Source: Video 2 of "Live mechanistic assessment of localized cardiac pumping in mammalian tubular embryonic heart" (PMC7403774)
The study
The authors use optical coherence tomography (OCT) to image the beating, valveless tubular heart of live wild-type CD-1 mouse embryos at embryonic day 9.25, cultured at 37°C with the yolk sac intact, and study how wall movements relate to blood flow in separate heart regions.

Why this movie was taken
It is the structural and Doppler recording of the right ventricle, from one embryo. Greyscale is OCT structural intensity. Colour (magenta and cyan in the frames) is overlaid Doppler signal, the blood velocity component along the imaging beam; the text does not say which colour is which direction. Single panel. Data gathered over many beats were synchronized to the same phase into one cycle at 100 volumes per second (10 ms steps). The clock runs from 0 to 0.560 s; the file has 341 frames but only about 57 distinct, so the cycle appears to be repeated. Scale bar 150 µm.

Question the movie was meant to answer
How do the ventricle's lumen and the blood flow in it change over a heartbeat, and how are they related in time?

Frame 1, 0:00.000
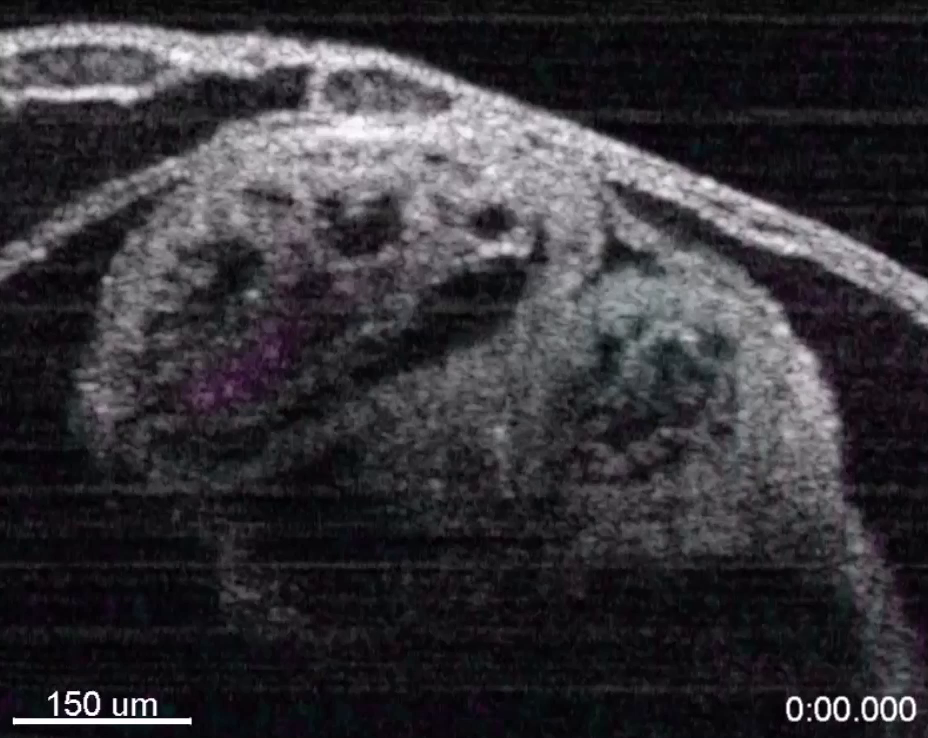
The embryo's heart at this stage is still a looped, valveless tube: a thin sleeve of contracting myocardium, an endocardial lining around the blood, and between them cardiac jelly, a watery matrix that scatters little light and so looks dark in OCT. In mouse embryos of this age, contraction normally travels from the inflow end through the ventricles to the outflow tract, with the jelly helping a modest wall shortening to narrow the lumen. Without valves, the direction of flow depends on pressure differences along the tube, so a region can be filled or emptied by its neighbours as well as by its own wall. The recording tests this by comparing the right ventricle's lumen with its blood velocity through one beat.

Here the ventricle, probably the chamber in the close-up, has an open, blood-filled lumen. Dark pockets beneath its outer wall are probably jelly or recesses between early trabeculae. Blood is moving in an oblique stream through the lumen, with Doppler signal mostly of one sign. A weak signal of the opposite sign covers both the cavity and the solid wall of the neighbouring heart segment, so part of it must be tissue motion. Doppler reports only motion along the beam, so unmarked blood may still be moving across it. One frame cannot show whether the ventricle is filling or emptying.

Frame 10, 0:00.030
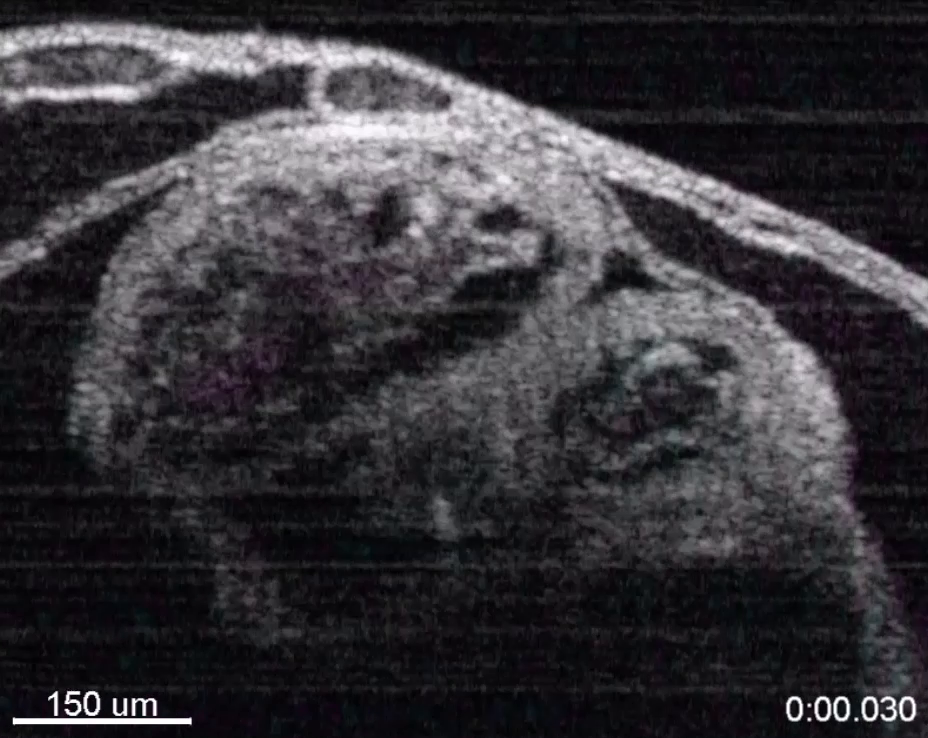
The ventricle is probably in the later part of a filling phase. Its side wall bows outward by about 4 µm in 30 ms, and the dark pockets beneath its outer wall shrink, most clearly the outermost one, as expected if an expanding lumen squeezes jelly or trabecular recesses. Meanwhile its stream of blood weakens and spreads along the oblique lumen, so the velocity component along the beam is falling although the chamber still widens: less blood may be entering, or it may be turning across the beam. Tissue shifting through the image plane could also close the pockets.

The neighbouring segment is probably finishing a contraction. Its superficial wall draws inward by about 20 µm, deepening the notch between the two segments, and its cavity becomes more compact around its bright inner lining. Its Doppler signal fades as this motion slows. Because that signal also lies on the inward-moving wall, its sign probably means motion away from the surface, and the ventricle's stream would then run toward the surface. Whether this segment feeds the ventricle cannot be judged from one plane.

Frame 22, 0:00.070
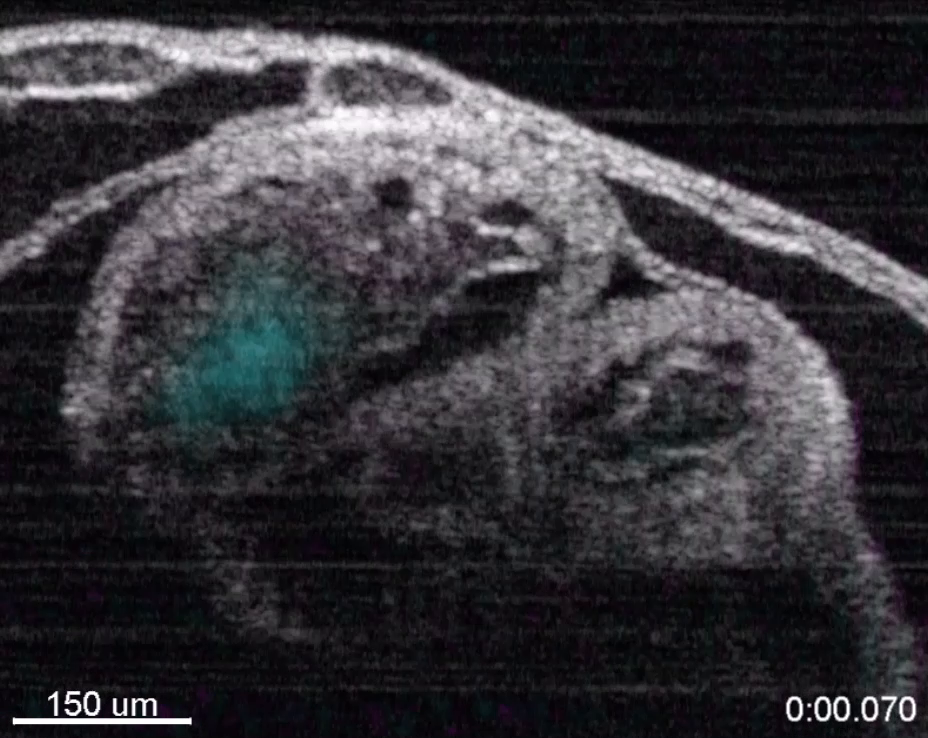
The ventricle's blood reverses direction along the beam and speeds up while the chamber is still widening. The old stream dies to almost nothing by 0.040 s, and opposite-sign flow starts deep in the lumen at 0.050 s, then strengthens and spreads toward the outer wall. Passing through near-zero velocity makes this a true reversal rather than Doppler wrap-around. Blood nearer the outer wall keeps a weak signal of the original sign, perhaps recirculation or tissue motion.

The side wall bows outward by a further 7 µm and looks thinner, while the pockets under the outer wall stay small or shrink, so the new flow begins in an expanding chamber. It may be incoming blood turning deeper along the curved lumen, drawn by the wall's recoil or driven by the neighbour's last push. Contraction starting outside this plane could also send blood through here and stretch the side wall.

The oblique dark band is now edged by a bright line, probably endocardium, so it is more likely cardiac jelly than lumen. The neighbouring segment's superficial wall stops moving inward at about 0.050 s and its cavity opens slightly, suggesting that its contraction is easing.

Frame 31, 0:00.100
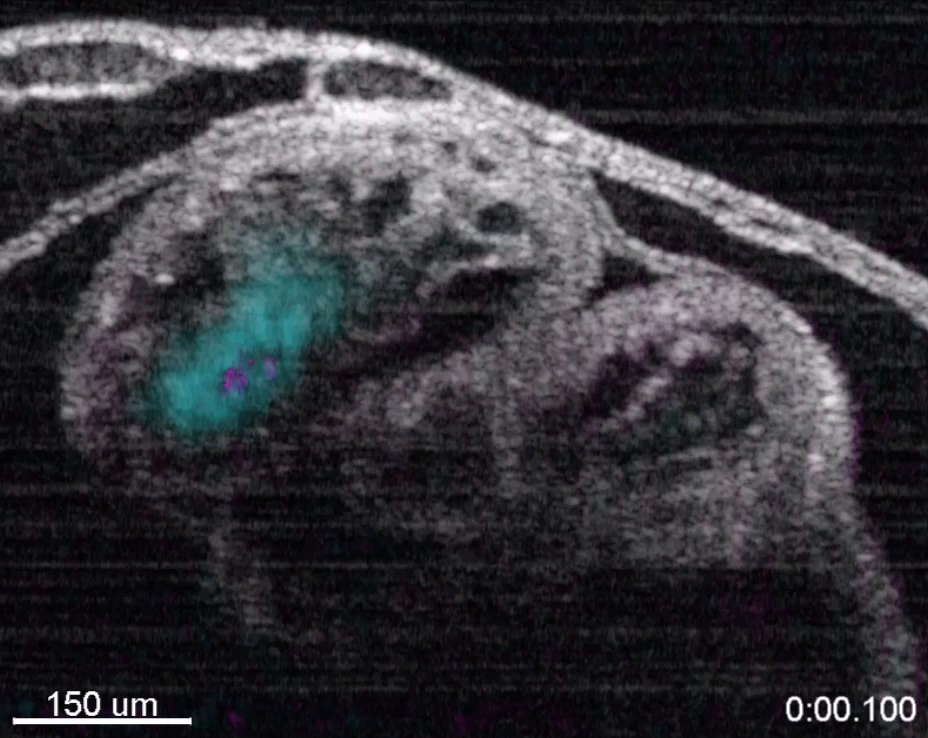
The ventricle is probably passing from filling to emptying. Its reversed stream accelerates and lengthens into an oblique jet. Specks of the opposite sign appear at its core from 0.080 s and enlarge by 0.100 s; surrounded by the strongest flow, they are probably Doppler wrap-around where blood exceeds the measurable velocity, not backflow.

The side wall keeps moving outward until about 0.090 to 0.100 s, by some 5 µm, so the jet's rise overlaps with widening of the chamber. Closure seems to start from inside: from 0.090 s the grainy blood-filled region narrows, the pockets beneath the outer wall enlarge, and new ones open beside the side wall, before the outer contour draws in. Myocardium beginning to contract would push jelly and lining inward in this way, and jelly in tubular hearts is known to thicken during systole (PMC6463132). Tissue passing through the plane could contribute. A weak opposite-sign signal on the side wall is probably its own motion.

The neighbouring segment's superficial wall lifts back toward the surface by about 10 µm and now carries the Doppler sign opposite to that of its earlier inward motion, while a dark cleft, probably jelly, widens beneath it. It is therefore relaxing as the ventricle's flow peaks, as an upstream segment would.

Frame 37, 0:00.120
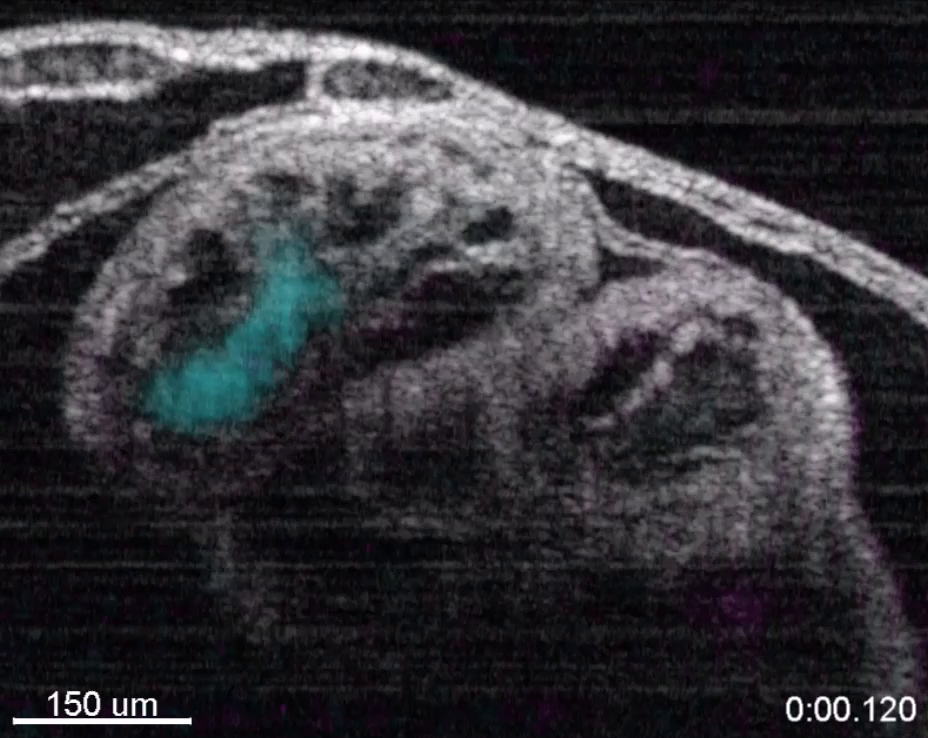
The ventricle is probably ejecting, with its peak velocity just past. The wrap-around specks in the jet's core shrink by 0.110 s and almost vanish by 0.120 s, while the surrounding flow keeps its sign and stays strong. The fastest blood has therefore probably dropped back within the measurable range, which also supports reading the specks as wrap-around rather than backflow.

The stream meanwhile narrows into a curved, sharper-edged channel. Around it, the dark pocket next to the side wall deepens and the jelly band on the opposite flank looks broader and darker, while the outer contour has only just turned inward, by about 2 µm. The lumen thus seems to close mainly from within, as contracting myocardium pushes jelly and lining inward. A narrower stream without higher velocity would carry less blood, so outflow may be starting to decline, although one plane and one velocity component cannot prove this.

The neighbouring segment goes on relaxing: its superficial wall rises another 8 µm or so toward the surface and still carries the sign of that motion, and its lining stands out more sharply beside the dark, probably jelly-filled cleft.

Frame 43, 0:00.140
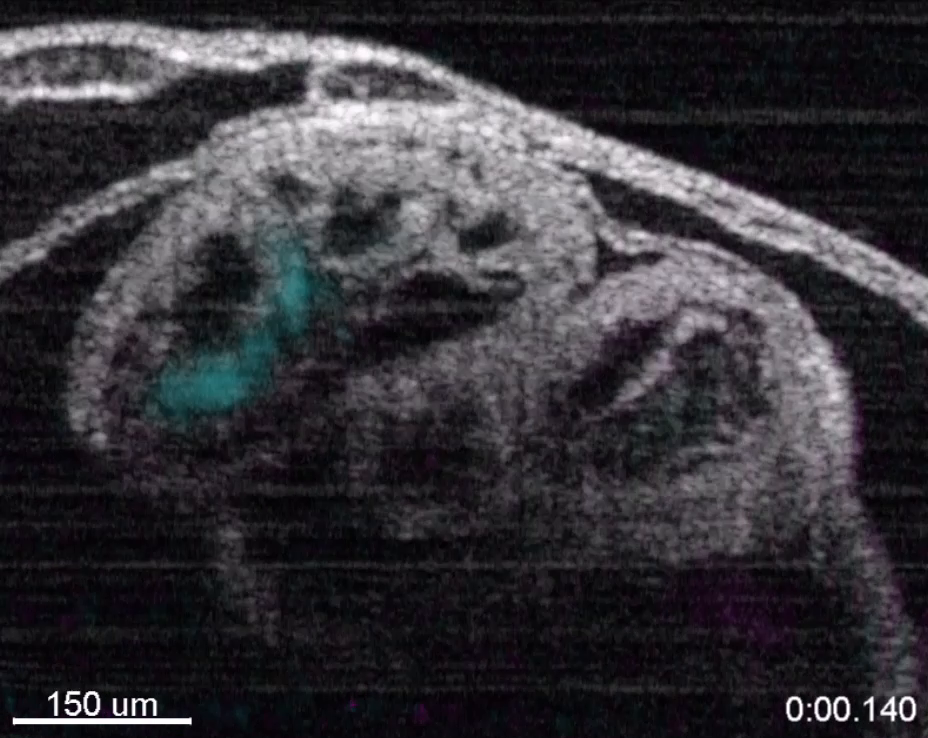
The ventricle is probably in late ejection, with outflow now declining. From 0.120 to 0.140 s, its jet keeps the same sign but loses about a quarter of its area, thins by roughly half near mid-length, weakens, and nearly pinches in two there. The last wrap-around specks also disappear, so velocity along the beam is falling while the channel narrows. Together these support the earlier suggestion that less blood is passing, although the pinch could partly be blood turning across the beam.

The contracting wall still seems to close the lumen from within. The pocket beside the side wall enlarges and presses up to the stream, and those under the outer wall become rounder and more sharply bounded, while the outer contour draws in by only about 4 µm. Jelly displaced inward would do this; it scatters little light, so the pockets stay dark, and they lack clear Doppler flow.

In the neighbouring segment, the superficial wall keeps lifting and a faint signal of the jet's sign strengthens inside the cavity. Blood is probably beginning to move in a relaxing, re-opening chamber, but its source is not visible.

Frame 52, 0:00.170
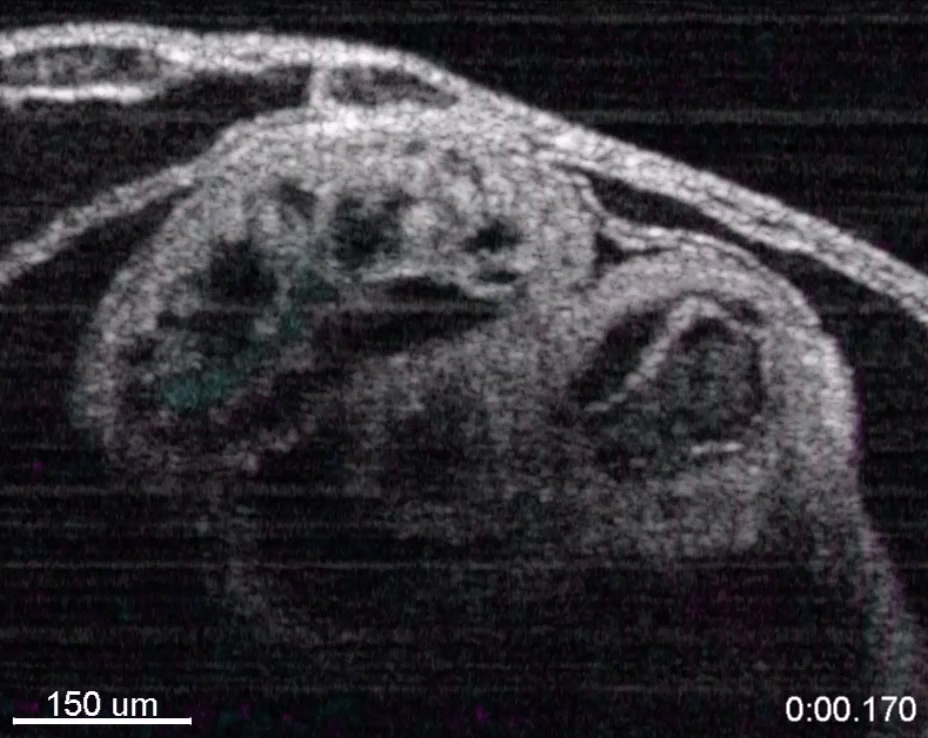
The ventricle is probably reaching the end of detectable ejection. Its jet keeps one sign throughout but thins, breaks up at mid-length and dims, leaving only faint patches along the old channel by 0.170 s. Velocity and channel width fall together, so the narrowing lumen is probably running out of blood to expel. Blood turning across the beam could account for some of the signal loss.

The side wall's outer contour draws inward by about 9 µm over these 30 ms, faster than before, so closure now involves the whole wall as well as the lining. The pockets beneath the outer wall are at their largest near 0.160 s; then grainy tissue crowds into the lower part of the one beside the side wall, as if the contracting wall were starting to fold the interior. Tissue shifting through the plane could contribute.

The neighbouring segment's superficial wall is still lifting, its cavity becomes rounder with a smoother, sharper lining, and a faint jet-sign signal persists inside. It is probably relaxing and filling as the ventricle empties. No connection between the two is visible, and an upstream chamber refilling from its own inflow would look the same.

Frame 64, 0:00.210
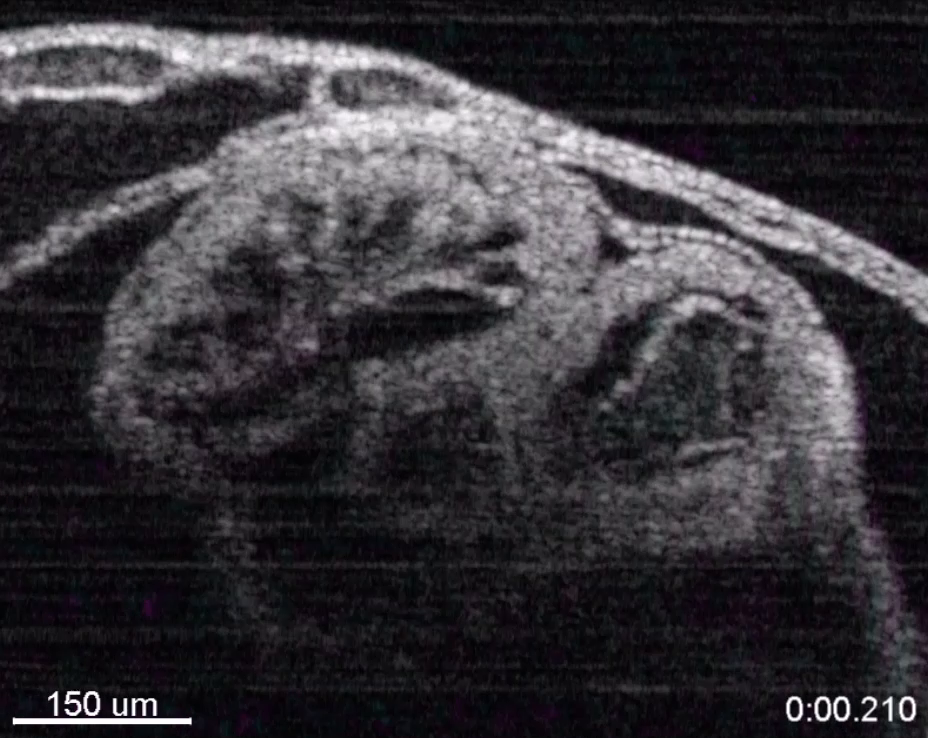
The ventricle keeps contracting after its detectable outflow has ended. The last jet signal fades through 0.180 s and is essentially gone by 0.190 s, yet the side wall's outer contour moves inward by about 13 µm, fastest between 0.170 and 0.190 s. The main channel therefore seems to close before the wall has finished shortening. The wall looks thick, as expected of shortened myocardium, and the dark pockets inside blur and shrink as grainy material crowds into them. This could be trabecular tissue folding together, residual blood entering the recesses, or tissue crossing the plane.

At 0.200 to 0.210 s, a faint signal opposite in sign to the jet appears in the interior beside the oblique jelly band. It may be the lining and trabeculae moving toward the surface, or a little backflow; it is too weak, in a chamber still closing, to say that filling has begun.

The neighbouring segment's superficial wall reaches nearly its full outward position and slows. Its lining stands off the far wall as well, leaving dark, probably jelly-filled gaps on both flanks, so the chamber looks relaxed but its inner tube is not yet fully distended. Only faint Doppler signal lies inside.

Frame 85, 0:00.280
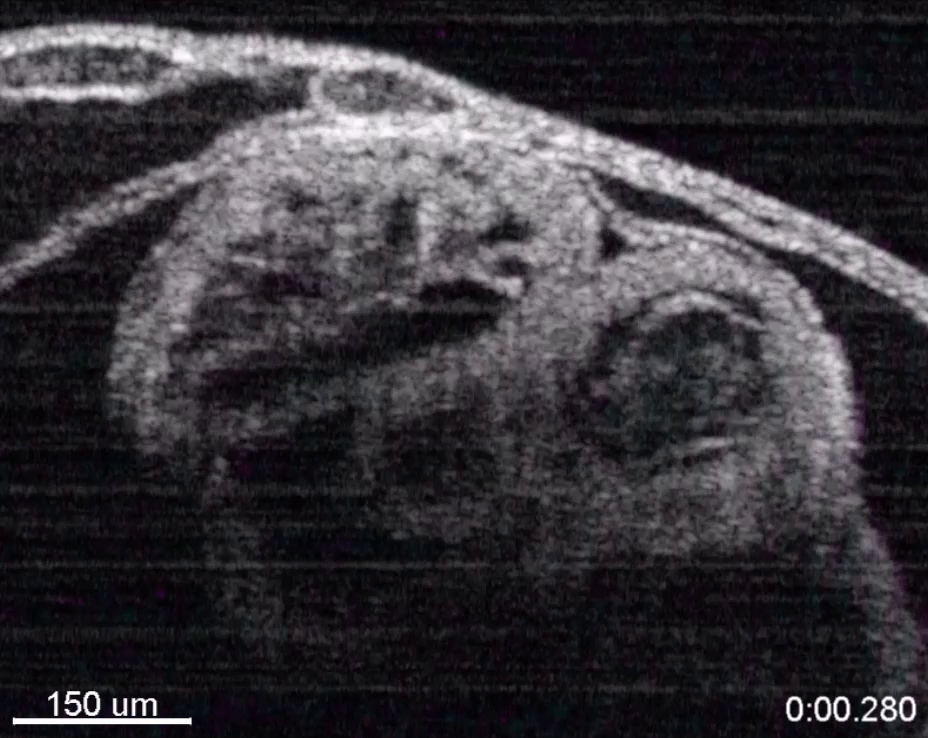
The ventricle is probably completing its contraction rather than refilling. The side wall's outer contour moves inward by another 11 µm, the wall looks thick, and the strands inside rise toward the roof. The dark pocket beside the side wall gives way to grainy material, probably trabecular tissue folded together with some residual blood.

During this closure, the faint signal opposite in sign to the ejection jet strengthens and spreads through the grainy interior beside the oblique jelly band, peaks around 0.230 to 0.250 s, then fades to traces by 0.280 s. It has the sign of the stream seen at the start of the cycle, but is far weaker than the jet. Because the tissue in the same place is moving toward the surface, the direction this sign probably reports, at least part of the signal is likely tissue motion. Residual blood squeezed along the lumen, or a little backflow in a tube without valves, could add to it.

The neighbouring segment's cavity stays angular until about 0.260 s, then rounds and widens as the dark jelly gaps narrow, with weak jet-sign flow inside. Its outer wall barely moves, so blood now appears to be distending the inner tube of an already relaxed segment.

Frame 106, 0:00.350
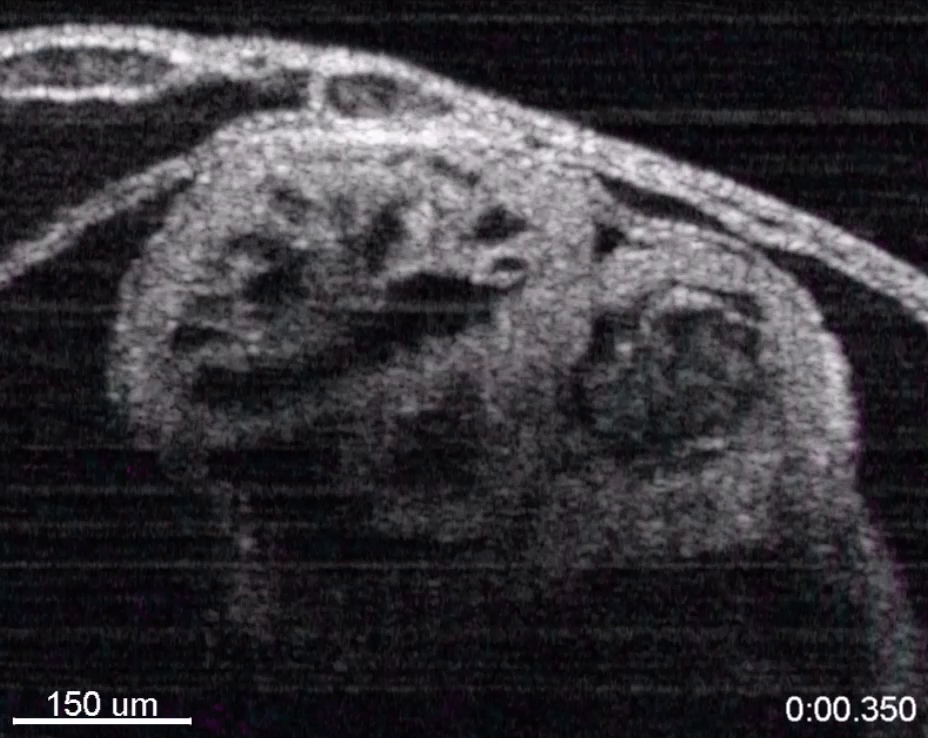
The ventricle probably passes from full contraction into relaxation. Its side wall reaches its innermost position at about 0.290 to 0.310 s, roughly 40 µm inside its widest position at 0.100 s, and the upper side wall then starts outward from about 0.320 s. Almost no Doppler signal appears in its lumen, so neither strong filling nor ejection is under way, although slow blood or flow across the beam would be missed.

The interior rearranges slowly. Dark pockets deepen between grainy strands, including one reopening beside the side wall, and a small bright-rimmed hollow forms at the end of the oblique jelly band. Trabecular tissue packed together by contraction could be separating as jelly or blood returns between the strands; drift through the plane could contribute.

The neighbouring segment's rounded cavity becomes lobed, its lining folds, and a dark gap reopens on the flank facing the ventricle, while its superficial wall stays fully lifted. Weak jet-sign signal persists at first and fades by 0.350 s. The segment therefore still looks relaxed, and its soft lining is probably slack rather than squeezed by the wall.

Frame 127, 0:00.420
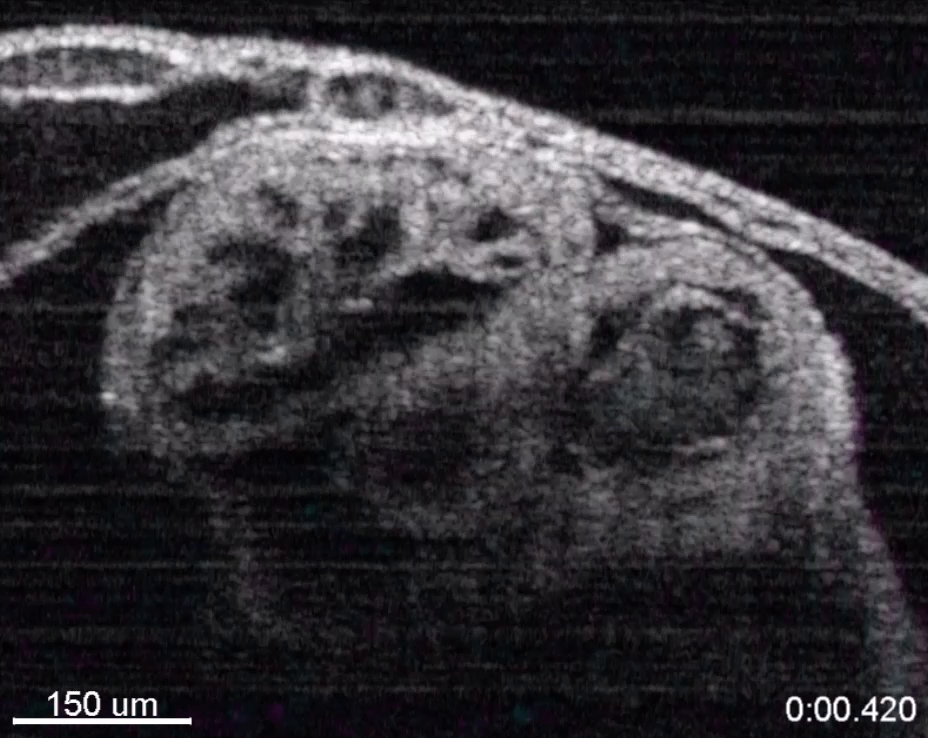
The ventricle is now probably relaxing back toward its resting shape, still without fast filling. The side wall's outer contour moves outward slowly and steadily, by about 7 µm, and the wall looks thinner by 0.420 s. Meanwhile the pockets beside and beneath the walls open wider, divided by clearer grainy strands, probably early trabeculae being drawn apart as the myocardium lengthens and jelly spreads back between them. The chamber lumen stays almost free of Doppler signal, so elastic recoil may be drawing in blood too slowly to register, or blood may be entering across the beam or outside this plane. Work on chick hearts has proposed that jelly compressed or stretched in systole stores energy for this re-opening (PMC6463132). Tissue moving through the plane could also account for part of the opening.

In the neighbouring segment, the cavity first rounds again, then by 0.420 s its lining looks more compact, with dark, probably jelly-filled gaps toward the ventricle and outer wall. Its superficial wall stays fully lifted and its Doppler signal is close to nil, so contraction has not visibly started there.

